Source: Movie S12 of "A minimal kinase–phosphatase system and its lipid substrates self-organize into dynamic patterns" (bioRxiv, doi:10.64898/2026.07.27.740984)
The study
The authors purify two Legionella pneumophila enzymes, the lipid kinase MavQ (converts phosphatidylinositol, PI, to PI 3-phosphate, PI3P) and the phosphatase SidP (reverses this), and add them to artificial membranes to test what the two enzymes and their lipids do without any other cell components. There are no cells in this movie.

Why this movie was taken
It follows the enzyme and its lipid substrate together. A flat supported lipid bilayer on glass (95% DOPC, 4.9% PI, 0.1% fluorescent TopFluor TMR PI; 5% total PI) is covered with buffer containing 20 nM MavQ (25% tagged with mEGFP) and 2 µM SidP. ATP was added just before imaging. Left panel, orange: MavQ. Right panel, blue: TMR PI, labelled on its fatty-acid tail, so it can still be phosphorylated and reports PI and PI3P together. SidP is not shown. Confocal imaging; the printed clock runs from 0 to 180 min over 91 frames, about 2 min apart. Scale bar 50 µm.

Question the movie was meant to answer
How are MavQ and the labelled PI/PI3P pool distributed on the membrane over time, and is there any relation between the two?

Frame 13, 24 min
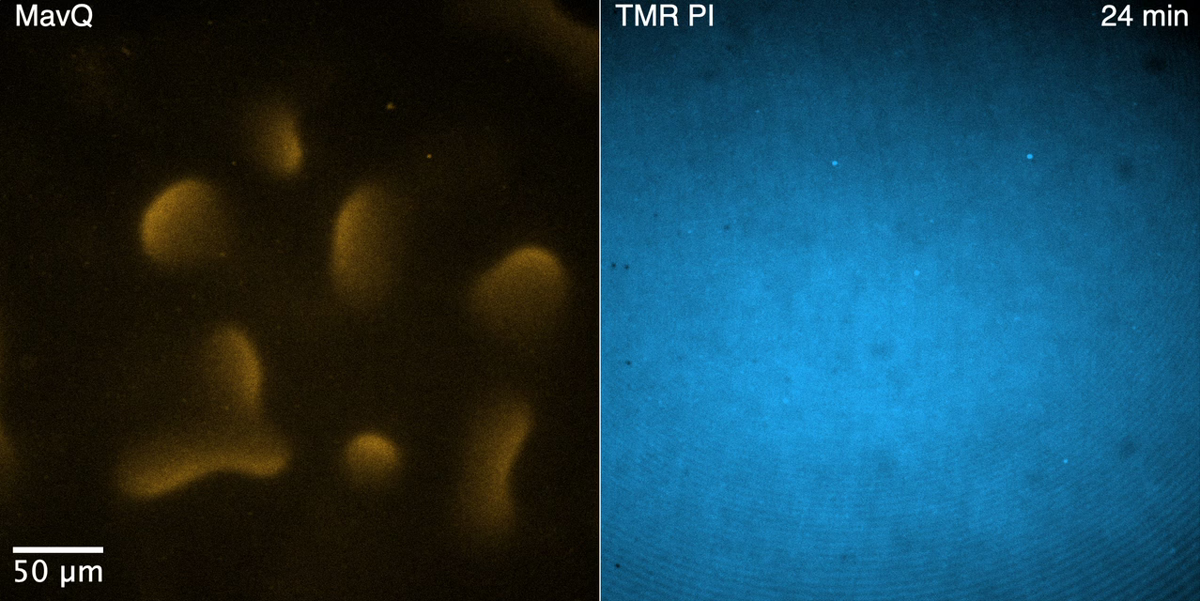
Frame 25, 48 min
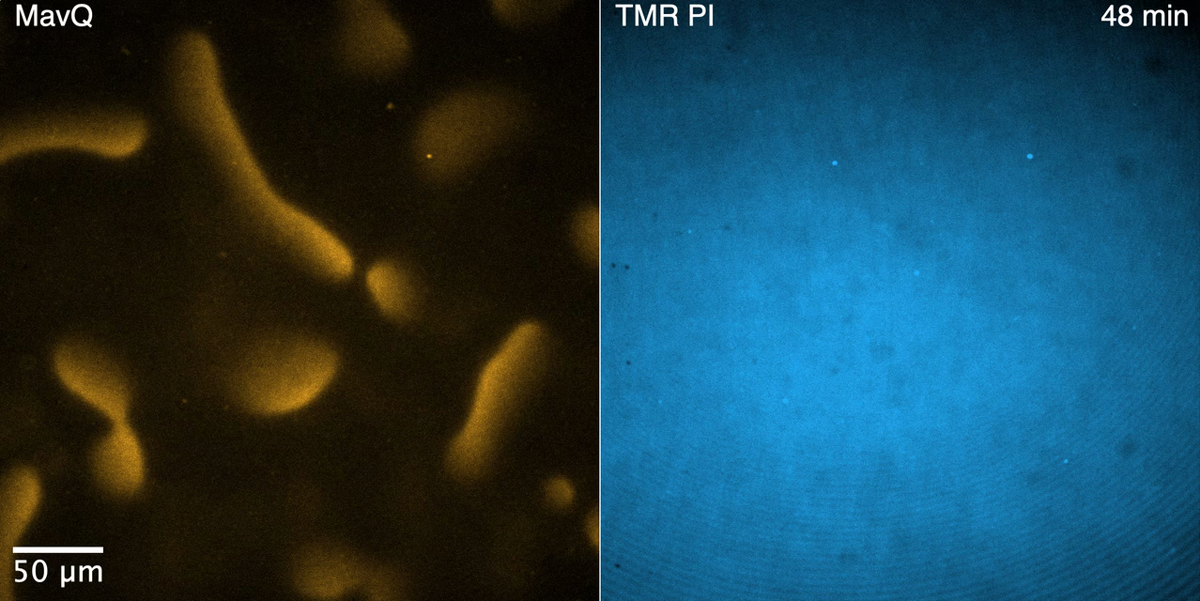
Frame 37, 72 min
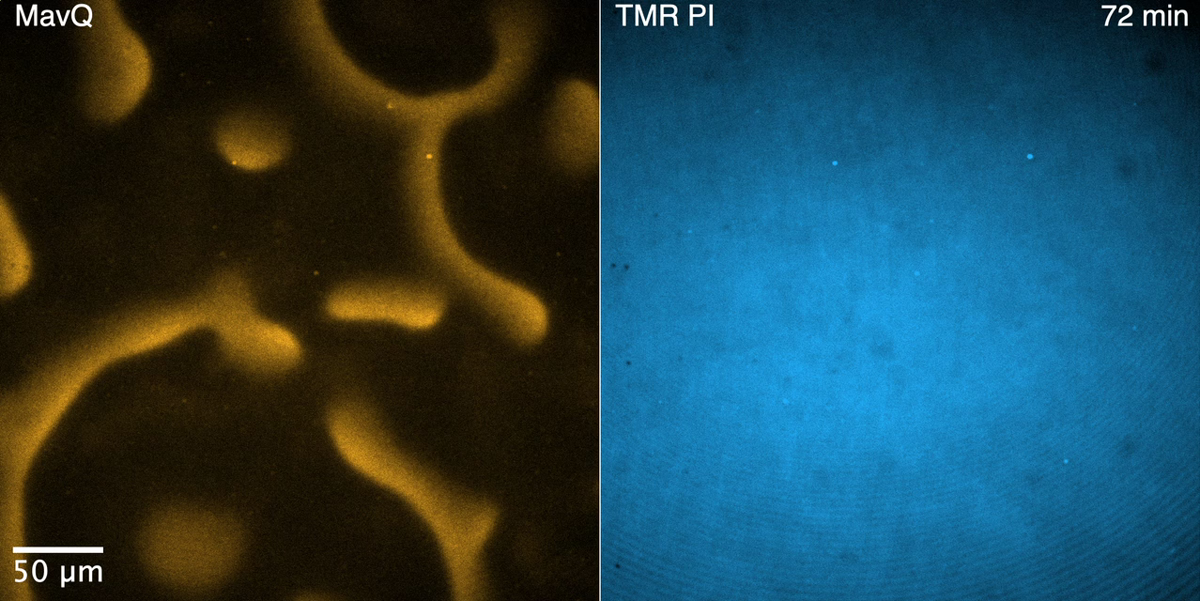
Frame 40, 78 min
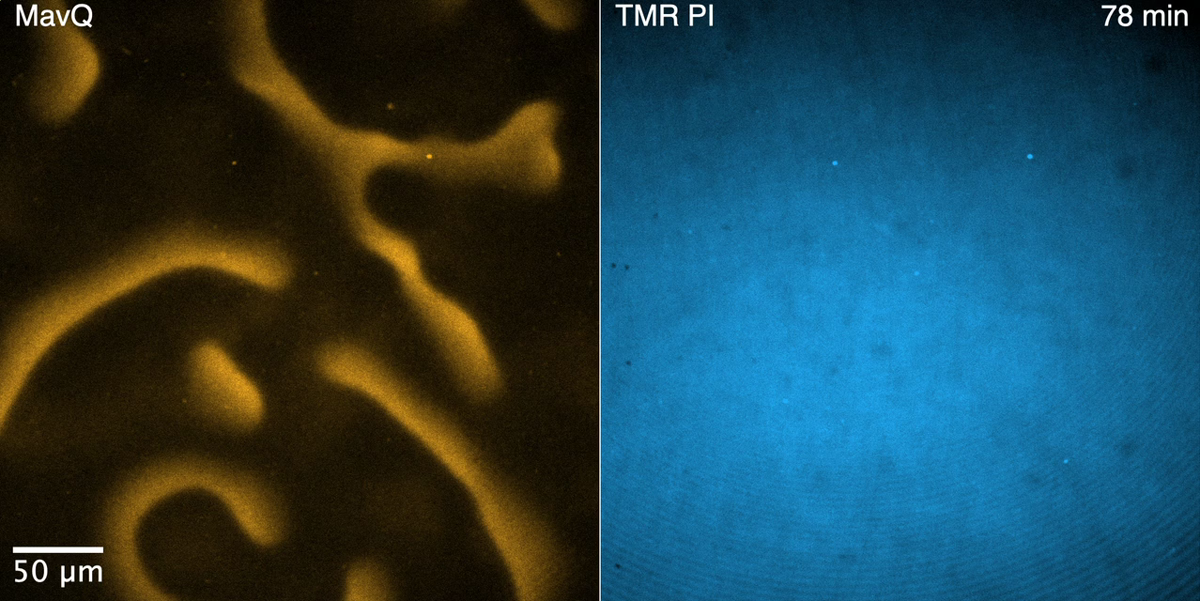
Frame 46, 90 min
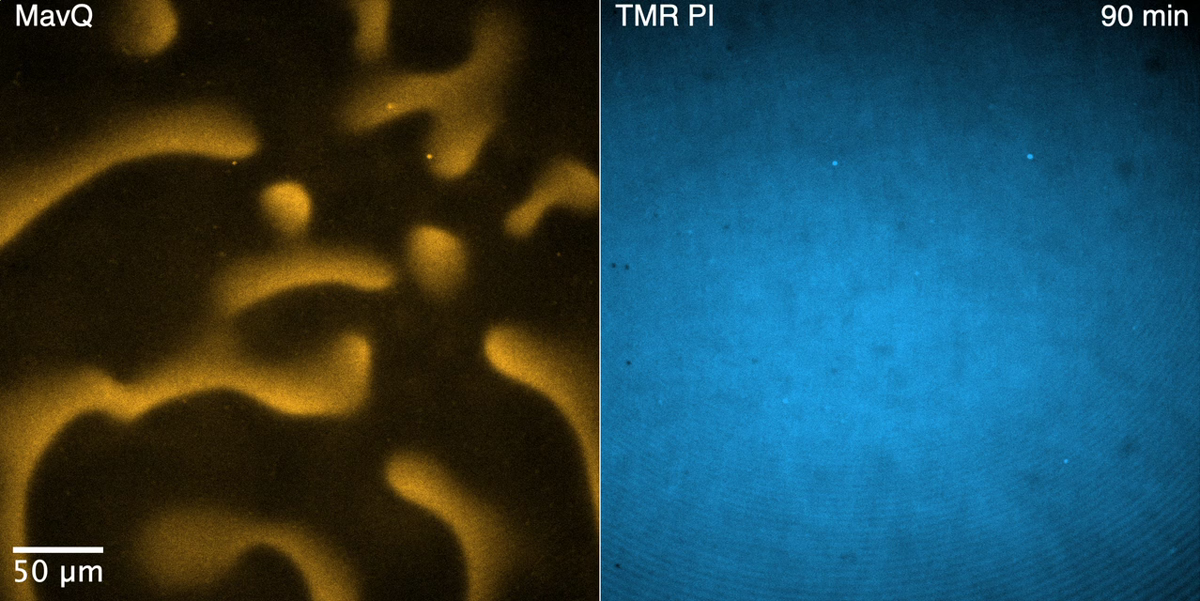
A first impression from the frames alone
Total labelled PI/PI3P is weakly excluded from MavQ waves and follows them. The lipid sheet looks even by eye, but the notes' corrected measurements show it 2-3% dimmer under MavQ from about 14-18 min. The dip travels, splits and fuses with the waves and recovers after they pass. The tail label survives phosphorylation, so conversion alone should not change it. A kinase that binds PI3P might be expected to gather the lipid, yet the total pool goes down. Exclusion by crowded protein is the leading inference; altered dye brightness is the main rival. It implies that the enzyme pattern also moves lipid weakly, while PI3P is probably made and erased locally.

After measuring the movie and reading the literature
Dense enzyme waves slightly push membrane lipids aside
As waves of a bacterial enzyme sweep across an artificial membrane, the tagged lipid beneath them becomes about 3 percent dimmer and recovers after they pass; the source paper already reports this and shows that unrelated lipids do the same.

The lipid sheet looks uniform, but MavQ waves leave a faint shadow in it. In movie S12 the tail-labelled PI is dimmer under MavQ than around it in 659 of 660 patch outlines, and in 84 of 84 frames from frame 8 on, by 2.58% on average. The same outlines placed at mirrored positions are dimmer in 320 of 644, as chance predicts. The dip is only suggestive at frame 8, clear at frame 9 (16 min), and deeper where MavQ is denser. At any one spot it comes with the wave and is over two frames after the peak. Splitting and fusing were judged by eye, not scored. The video is compressed, so these are percentages of displayed brightness.

The other movies show what kind of effect this is. Labelled PC and PE, which MavQ cannot phosphorylate, dim as well (1,551 of 1,555 patches in S14, S15 and S18), and a second PI movie repeats it (452 of 462 in S13). With total PI lowered to 1%, labelled PI brightens instead, in 553 of 558 patches (S16), so the same measurement can see gathering. The dip is therefore not specific to the substrate.

The cause is inferred. Lifetime imaging, an inert crowding protein and kinase-dead MavQ could not be tested. Two dye families dimming alike favour real displacement over altered dye brightness but do not prove it, and steric and gradient-driven transport cannot be separated here.

The first reader was right in both observation and leading inference, but the authors made the movie to show this. They state that the pool is weakly excluded at 5% PI, cite this movie, give the PC, PE and 1% PI controls, and offer steric repulsion or diffusiophoresis; Figs. 3C-H and S6 plot it. A related effect on lipid-anchored protein is known for MinDE waves (PMC6158289). What is added is a percentage, counts and nulls.

One lead may not be in print. Just behind the trailing edge, labelled PI is 0.40-0.56% brighter than further back in both 5% PI movies (60 of 70 and 67 of 67 frames), but not clearly so for PC or PE. Some PC and PE signal appears under a narrower shading correction, the PI3P probe shows no wake, and it was found after looking in few movies. I hold it at 35%. The finding itself is real, correctly read and already reported, hence the low score.

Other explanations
1. Dye dimming (quenching, local environment, FRET): about 12%. For: only brightness is measured. Against: similar in TMR and ATTO 647N, sign reversed for TMR PI at 1% PI; a small quench under a larger enrichment is not excluded. Deciding test (lifetime) not available.
2. Bleed-through of mEGFP: rejected; it would add signal.
3. Illumination, bleaching, focus, scaling: under 3%. Mirrored masks give 320 of 644 negative, against 659 of 660.
4. Label lost on phosphorylation: rejected; the tag is on the fatty acid, and PC and PE dip too.
5. Net gathering of PI by MavQ at 5% PI: not seen in S12 or S13; seen in S16 at 1%.

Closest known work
Source preprint 10.64898/2026.07.27.740984 (PMC13483921), passages read by DOI and from its PDF: same movie, observation, controls and explanation. Left over: a percentage, patch counts, nulls, and the tentative wake below.
PMC6158289 (Ramm 2018), passages opened, the nearest independent paper: MinDE waves redistribute lipid-anchored streptavidin on supported bilayers and act as a propagating diffusion barrier. Same: nonspecific displacement by a protein wave. Differs: the cargo is anchored protein, not plain lipid, and the proteins do not modify lipids.
Shih 2019 and Ramm 2021, cited by the source for this effect, did not come up in the searches and were not read.

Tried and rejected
Frames 1-7 as evidence either way: rejected, masks are shading.
Frame 8 as a firm onset: narrowed to frame 9, because mirrored patches at frame 8 overlap the real ones.
General pile-up of lipid around waves (+0.3 to +1.2%): not claimed; the mean that includes the dips lifts the baseline. With a MavQ-poor baseline the maximum behind the trailing edge is smaller but not zero: S12 0.19, S13 0.49, S15 0.29, S14 0.09, S18 0.07%.
Time lag of the dip: not claimed; k=±1 are nearly equal at 2 min sampling, and the lipid minimum is 0-2 binned pixels from the MavQ peak.
Dip size as a measure of lipid affinity: rejected, because display scaling differs between movies.

